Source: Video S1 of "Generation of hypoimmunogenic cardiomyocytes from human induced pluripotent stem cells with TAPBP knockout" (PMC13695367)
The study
The authors use CRISPR-Cas9 to disrupt TAPBP, which encodes tapasin, a chaperone for HLA class I antigen presentation, in the human induced pluripotent stem cell line FfI14. They differentiate control and knockout cells into cardiomyocytes, purify them in lactate medium without glucose and glutamine, and compare their properties and their interaction with immune cells.

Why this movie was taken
It is part of the basic comparison of cell morphology and contraction between control and knockout cardiomyocytes. This one most likely shows the control. It is a single greyscale panel that looks like transmitted light, with no fluorescent marker mentioned. No drug or immune cells are mentioned for this recording. Frame interval, duration and scale are not given; there is no clock or scale bar, and many frames are duplicates.

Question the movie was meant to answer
What do these cells look like, and what movement, if any, do they show, where and with what timing?

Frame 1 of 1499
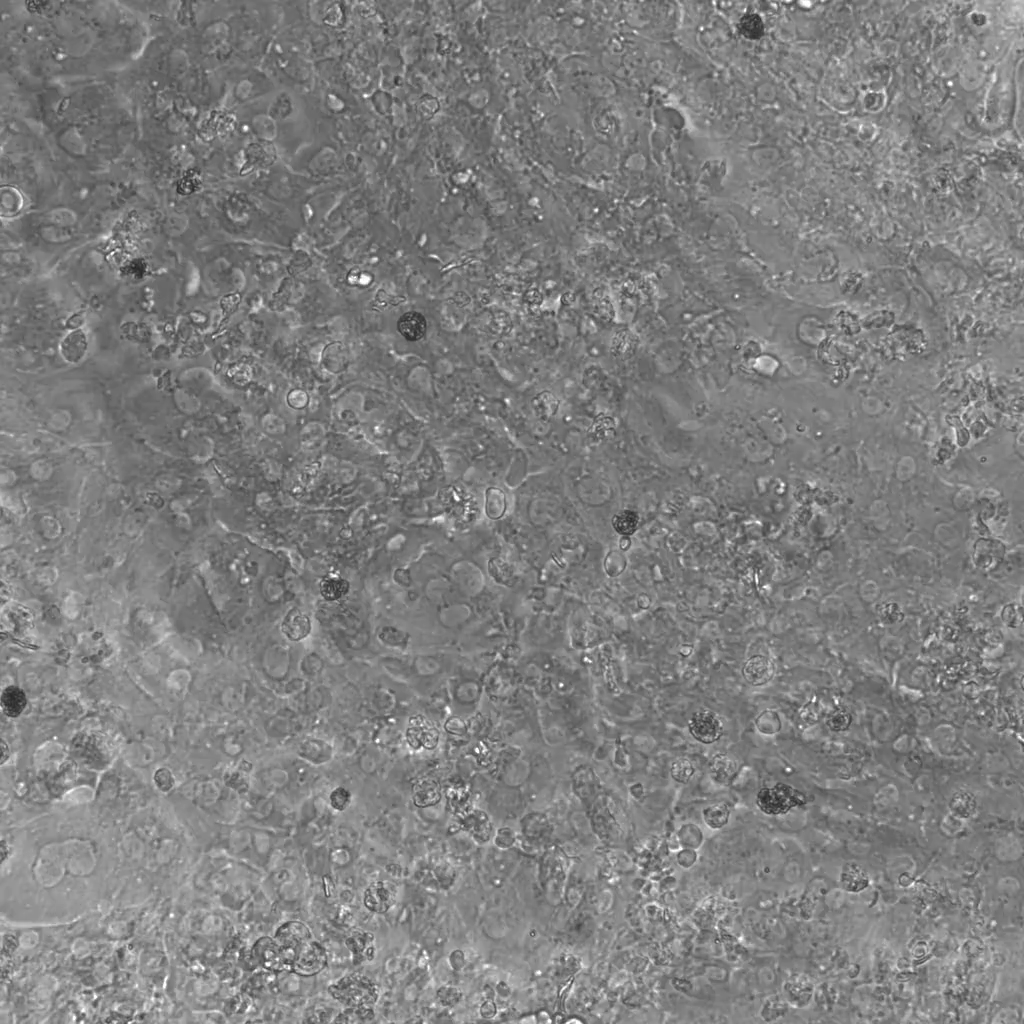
The cells are cardiomyocytes made from human iPSCs, settled into a crowded, nearly continuous sheet. Pale oval nuclei show through broad, flat cytoplasm with faint borders, and one large spread cell appears to hold two nuclei or one lobed nucleus; binucleation is common in cardiomyocytes. Dark granular spheres and refractile clumps lie over and between the cells. They are probably dying cells and debris, perhaps left from lactate purification, which cardiomyocytes survive by oxidising lactate while most other cells starve without glucose and glutamine.

From other work, such cells often beat spontaneously. Membrane depolarisation opens L-type calcium channels, the entering calcium releases more through ryanodine receptors, and calcium binding to troponin lets myosin pull on actin. SERCA and the sodium-calcium exchanger then clear calcium and the cell relaxes. Gap junctions pass the depolarisation on, so a connected sheet can beat together.

Tapasin works elsewhere, in the ER, helping load peptides onto HLA class I. The comparison therefore asks whether cells lacking it still look and contract normally; this is probably the control. The sheet looks attached and largely intact, but sarcomeres are not resolved, and one frame cannot show whether it is beating, resting or mid-contraction.

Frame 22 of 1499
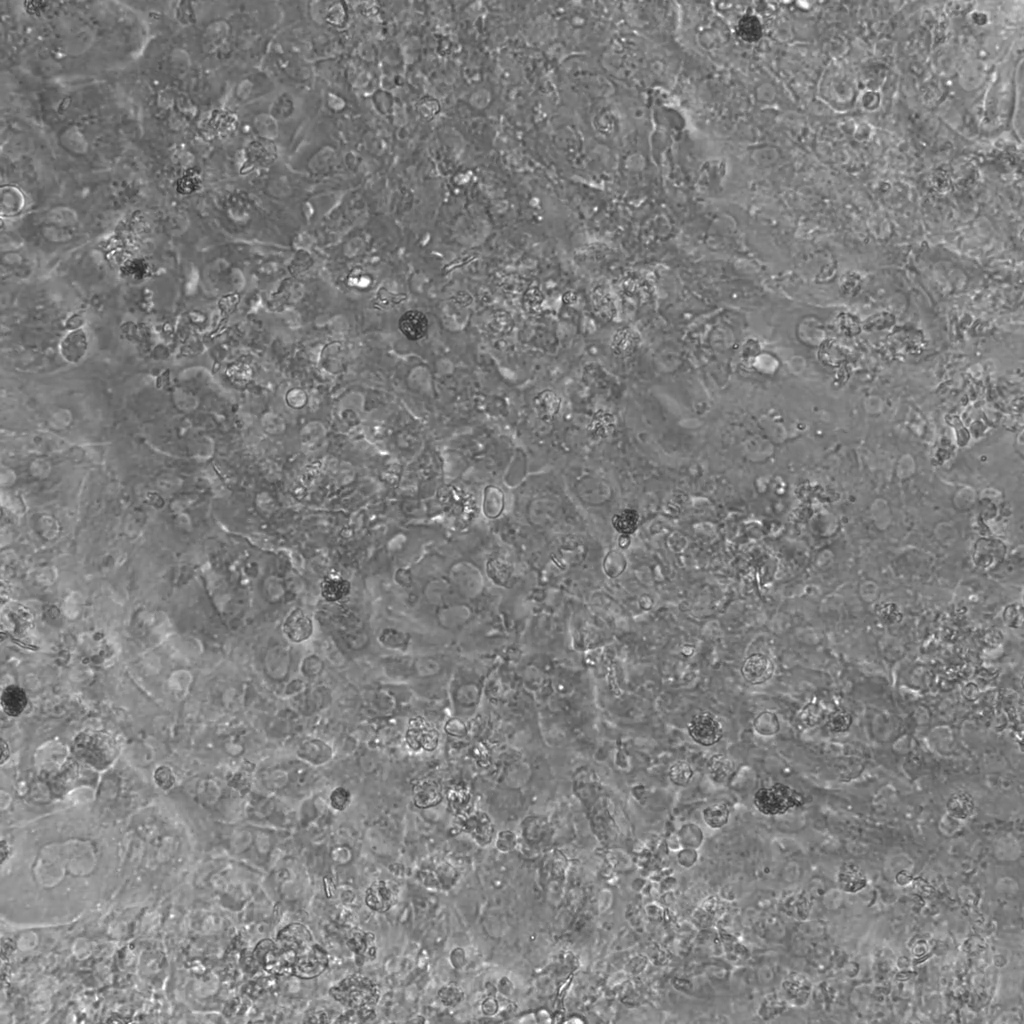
The sheet contracts, and the beat begins almost as soon as the recording opens. Nearly the whole field moves together: half of the displacement is done within about five frames and nine tenths within about 14, after which movement slows. The dark clump is drawn toward the middle and the granular spheres beside it move to meet it, while the upper-edge sphere, the bright refractile pair and the upright oval cell are pulled in other directions. Stage drift would carry everything together, so separate groups of cells are shortening and dragging their neighbours. The large spread cell is moved least; its nucleus barely shifts and its border is tugged slightly.

A fast start that then slows is what calcium-triggered shortening should look like, with myosin pulling on actin until stretched neighbours and matrix balance the force. Slow tone or loose wobble would not start across the whole field at once. The strokes are small, less than a tenth of the central dark sphere's width, and the return is not yet visible. No cell detaches, and the sheet stays intact.

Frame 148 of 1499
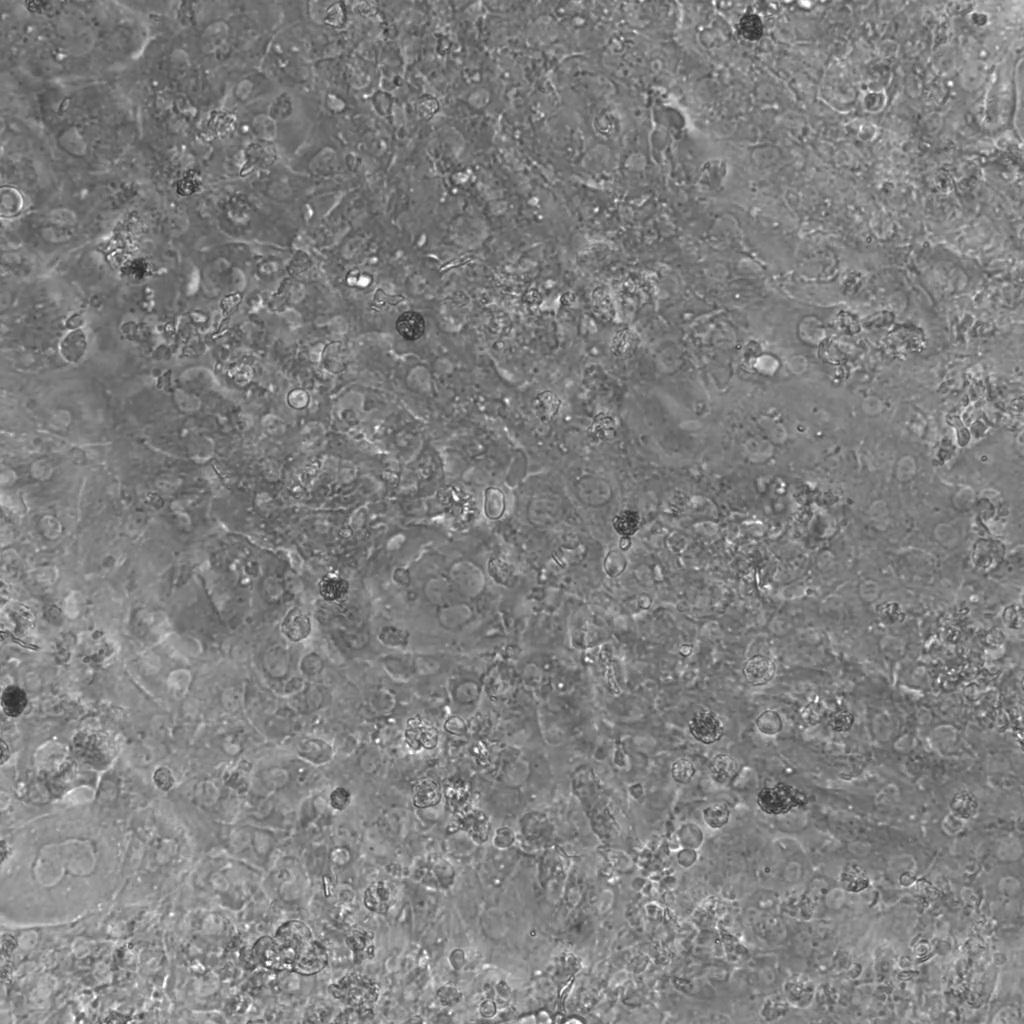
The sheet holds its contraction for most of this interval and then relaxes quickly near the end. Overall shortening peaks early and sags only slightly, but force is redistributed between cells meanwhile. The central dark sphere is pulled back past its starting place and toward the dark sphere on the opposite side, which moves to meet it. The dark clump lets go before the rest and briefly swings outward beyond its starting place. Then the whole field springs back together, and more than half of the displacement is gone by the last frame.

Such a plateau fits calcium staying high enough to keep myosin bound through a long action potential. The clump's early outward swing suggests that cells there relaxed first and were stretched by neighbours still pulling. In isolated cardiac myofibrils, relaxation also starts slowly and turns fast when a few weaker sarcomeres suddenly lengthen (PMC7932984); the same may happen between cells here. The large spread cell's nucleus hardly moves while its border is tugged. One out-and-back cycle is now nearly complete, and no cell detaches or divides.

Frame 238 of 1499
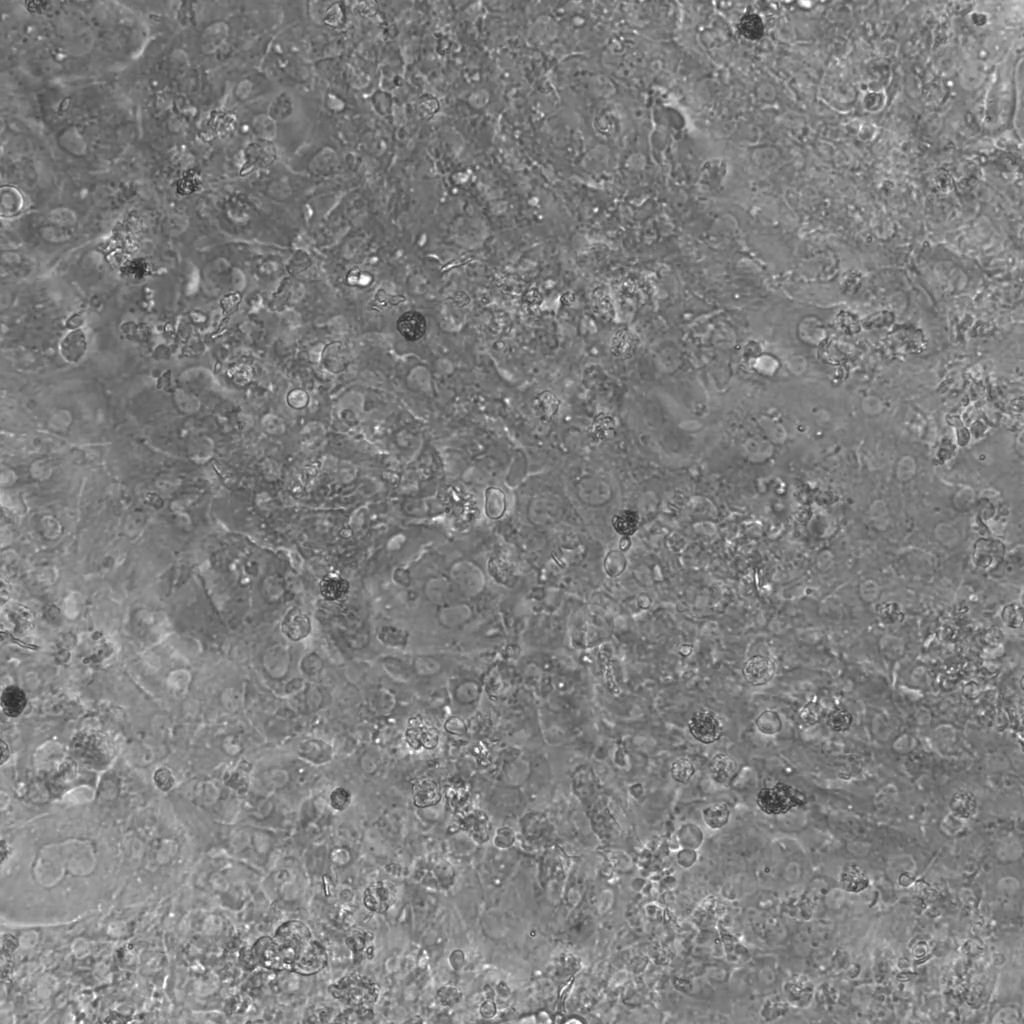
The sheet finishes relaxing and settles into rest. The central dark sphere covers the last part of its way back early in the interval, then creeps ever more slowly to the place it held before the beat. The clump, already nearly home, and the upright oval cell come to the same halt. By the end almost nothing moves.

The slow tail after a fast recoil fits the last calcium leaving the cytosol while cells and matrix creep back elastically. In other human iPSC-cardiomyocyte sheets, relaxation likewise has a fast and a slow phase, and the authors linked the slow one to calcium leaving through the sodium-calcium exchanger (PMC7511828). The cells are then probably in diastole, with tropomyosin covering the myosin-binding sites on actin. Because landmarks return to where they began, the earlier movement was a complete reversible beat rather than a lasting change in tone. Nuclei and borders keep their shapes and nothing detaches.

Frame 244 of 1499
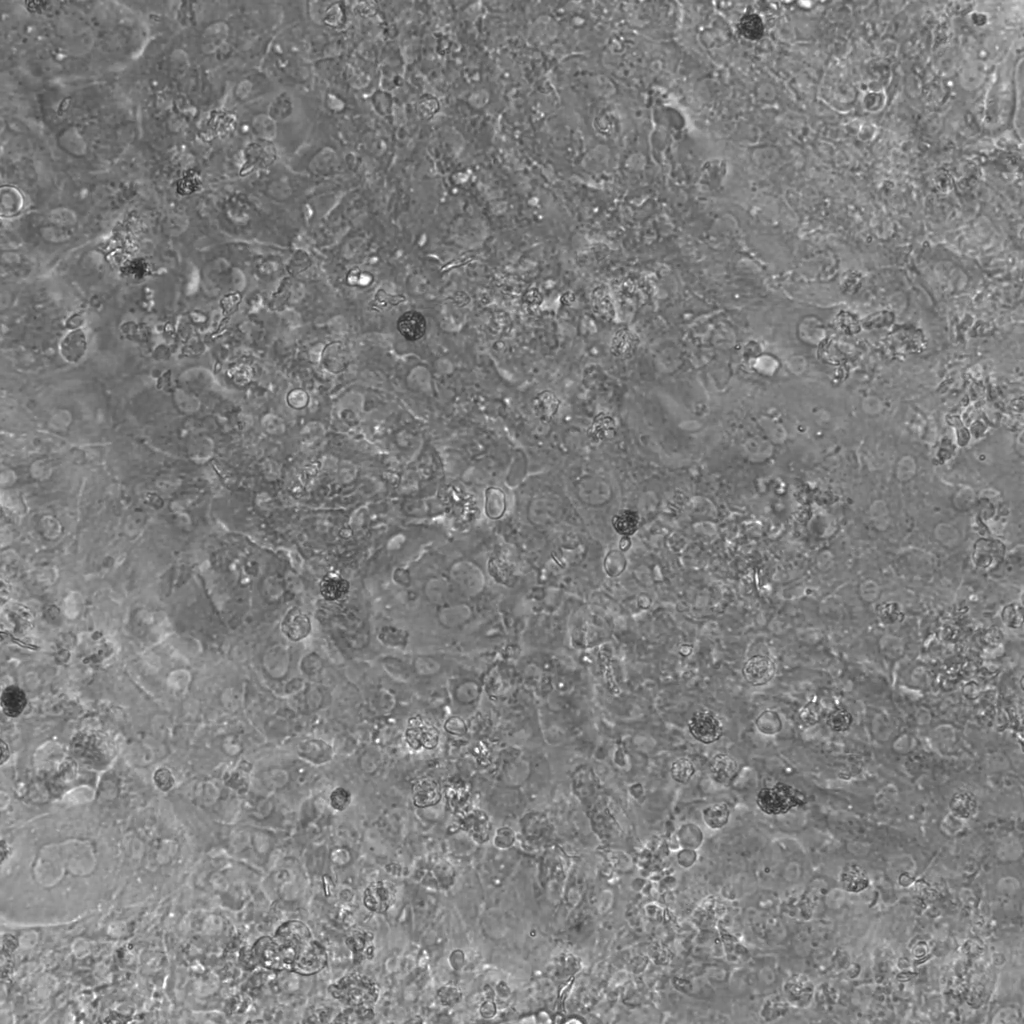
The sheet rests between beats over this short stretch. The dark clump, the granular spheres, the upright oval cell and the large spread cell hold their positions, with no shortening or recoil passing between neighbours. The only visible change is a faint out-of-focus shadow drifting over the flat cytoplasm, probably something floating in the medium above the cells.

The drifting shadow shows that time is passing, so this is real stillness of the tissue rather than a stopped picture. After the complete beat described before, the simplest reading is diastole: calcium is low and few myosin heads are bound to actin. These few frames alone cannot give the length of the rest.

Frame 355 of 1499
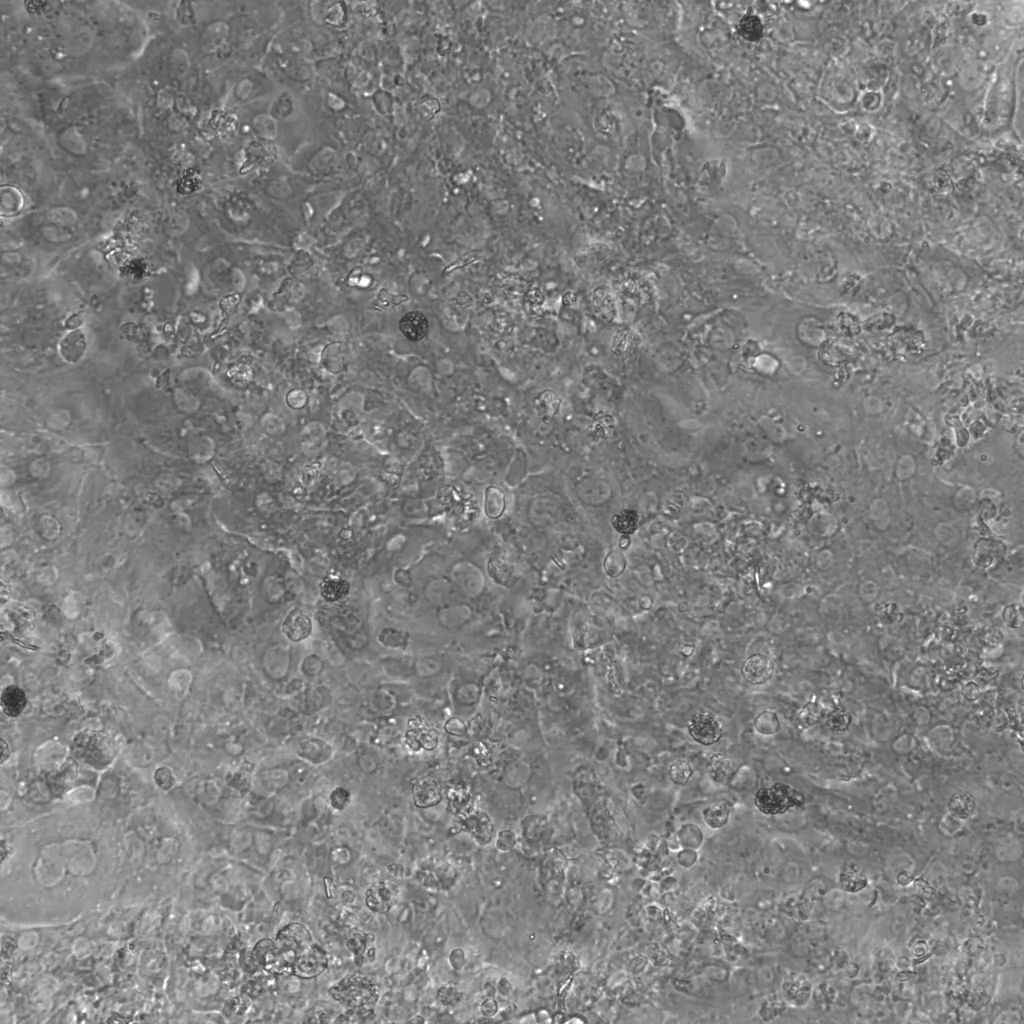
The sheet rests for most of this interval and then contracts at its end, in the second beat of the recording. For about 100 frames nothing moves; then within about ten frames most of the field is in motion. The central dark sphere shifts toward the dark clump's side, the clump moves back toward the middle, and the granular spheres beside it move to meet it. The large spread cell's nucleus shifts only slightly, so connected cells between these markers are shortening and pulling on quieter ones.

The abrupt start after stillness fits an action potential spreading through gap junctions: calcium binds troponin and exposes actin to myosin almost everywhere at once. Landmarks set off in the same directions as in the first beat, which points to the same groups of cells shortening each time. The second start comes about 345 frames after the first. The real beat rate is unknown because the frame interval is not given, and relaxation of this beat is not yet visible.

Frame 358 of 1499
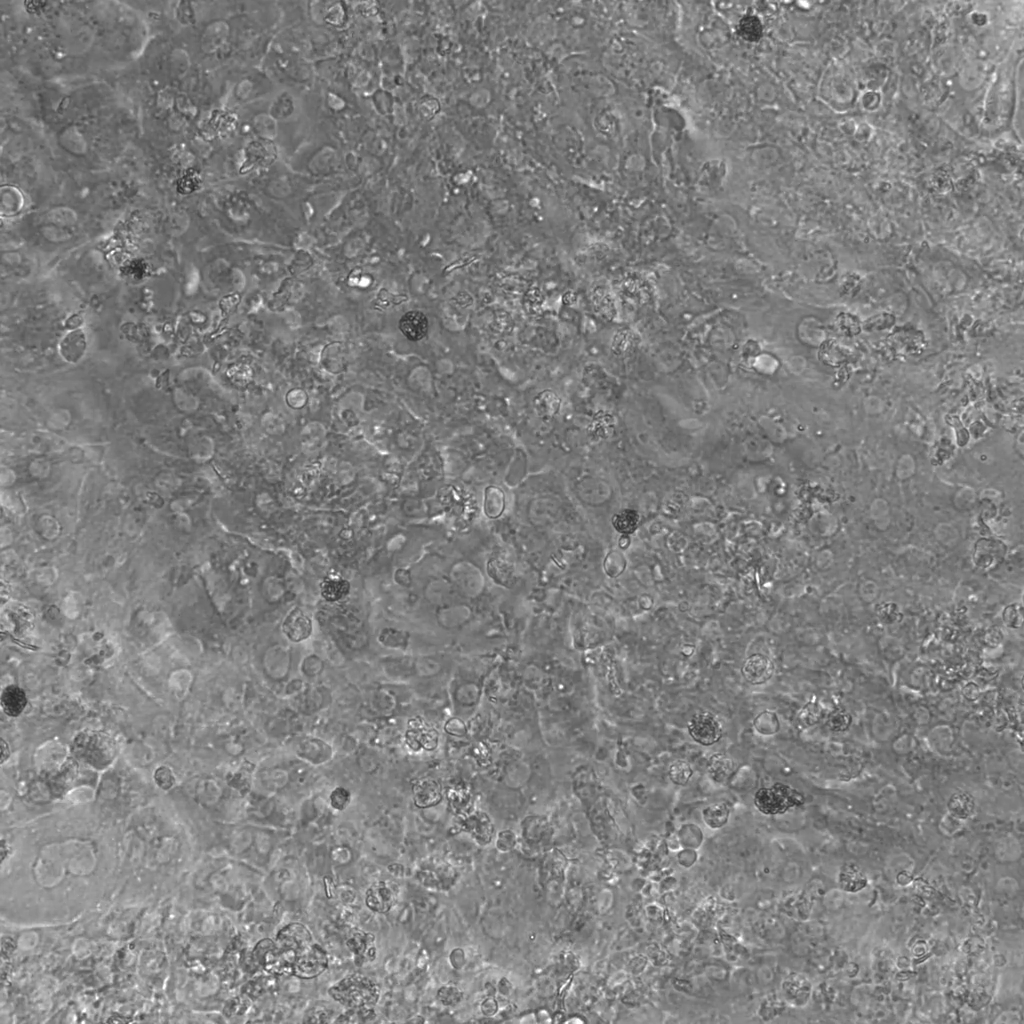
The sheet is still shortening over these few frames, but more slowly as it nears its peak. Overall displacement rises from about four fifths to nine tenths of its maximum. The dark clump and the granular spheres beside it creep a little further in, the bright refractile pair moves further toward the central dark sphere, and that sphere comes to the end of its first stroke and begins to turn.

Slowing before the peak is expected as active force meets growing resistance from stretched neighbours and matrix, while calcium is still bound to troponin. The sphere's turn suggests that cells on its other side are now pulling more strongly. No recoil of the sheet is visible yet; relaxation should follow as SERCA and the sodium-calcium exchanger lower calcium.

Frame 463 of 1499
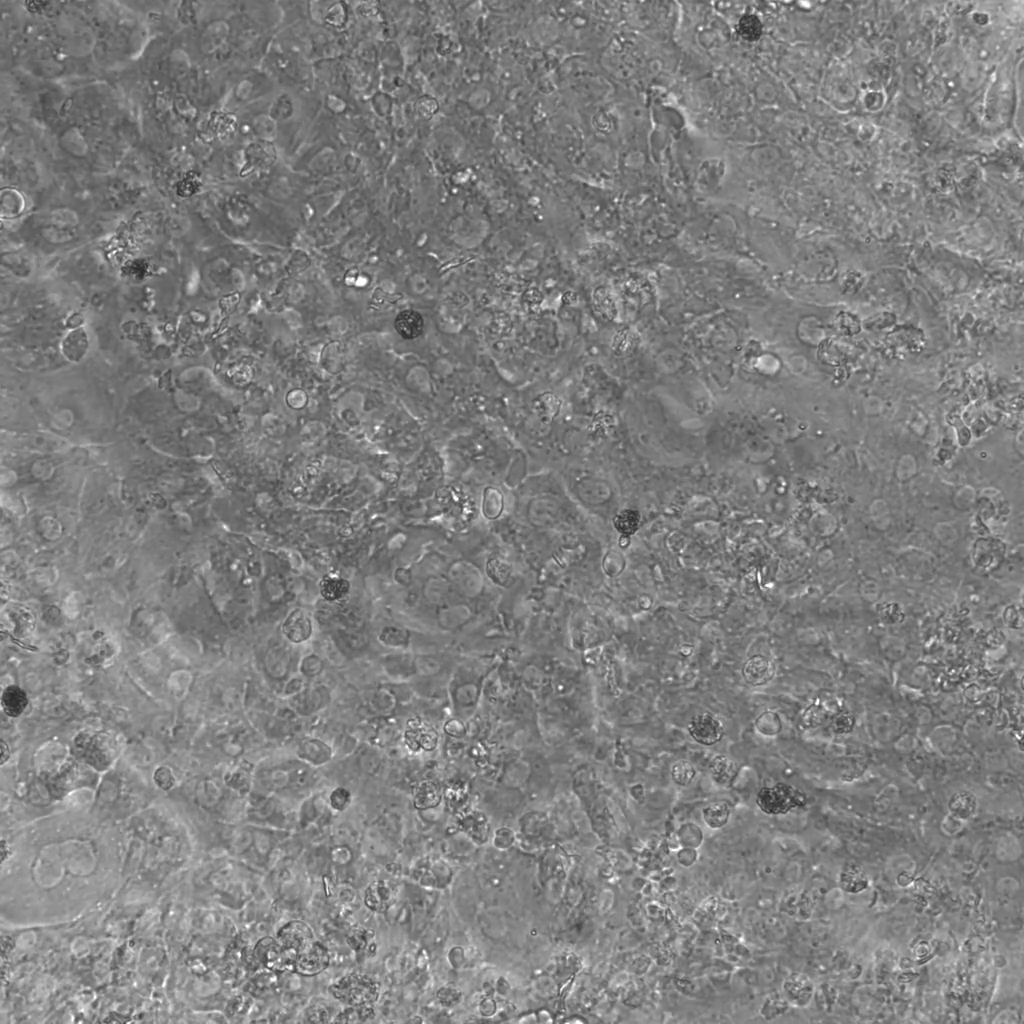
The sheet reaches peak shortening early and then stays contracted, while the pull inside it shifts from one group of cells to another. The central dark sphere and the bright refractile pair swing away from the dark clump, past their resting places, toward the dark sphere on the opposite side, which moves to meet them. The middle of the sheet is therefore stretched while groups of cells on both flanks shorten. The clump stays pulled inward until late, then slides back almost to its resting place.

This looks like relaxation only if the central sphere is followed alone. Across the field most of the displacement is still present at the end, so myosin is probably still pulling in most cells during a calcium plateau. Neighbours that develop force later, or hold it longer, would drag the sphere the other way. The clump's late slide suggests that its cells are the first to let go. In another human iPSC-cardiomyocyte sheet, contraction also began at several sites, and its authors suggested that the centre may be stretched passively (PMC7511828).

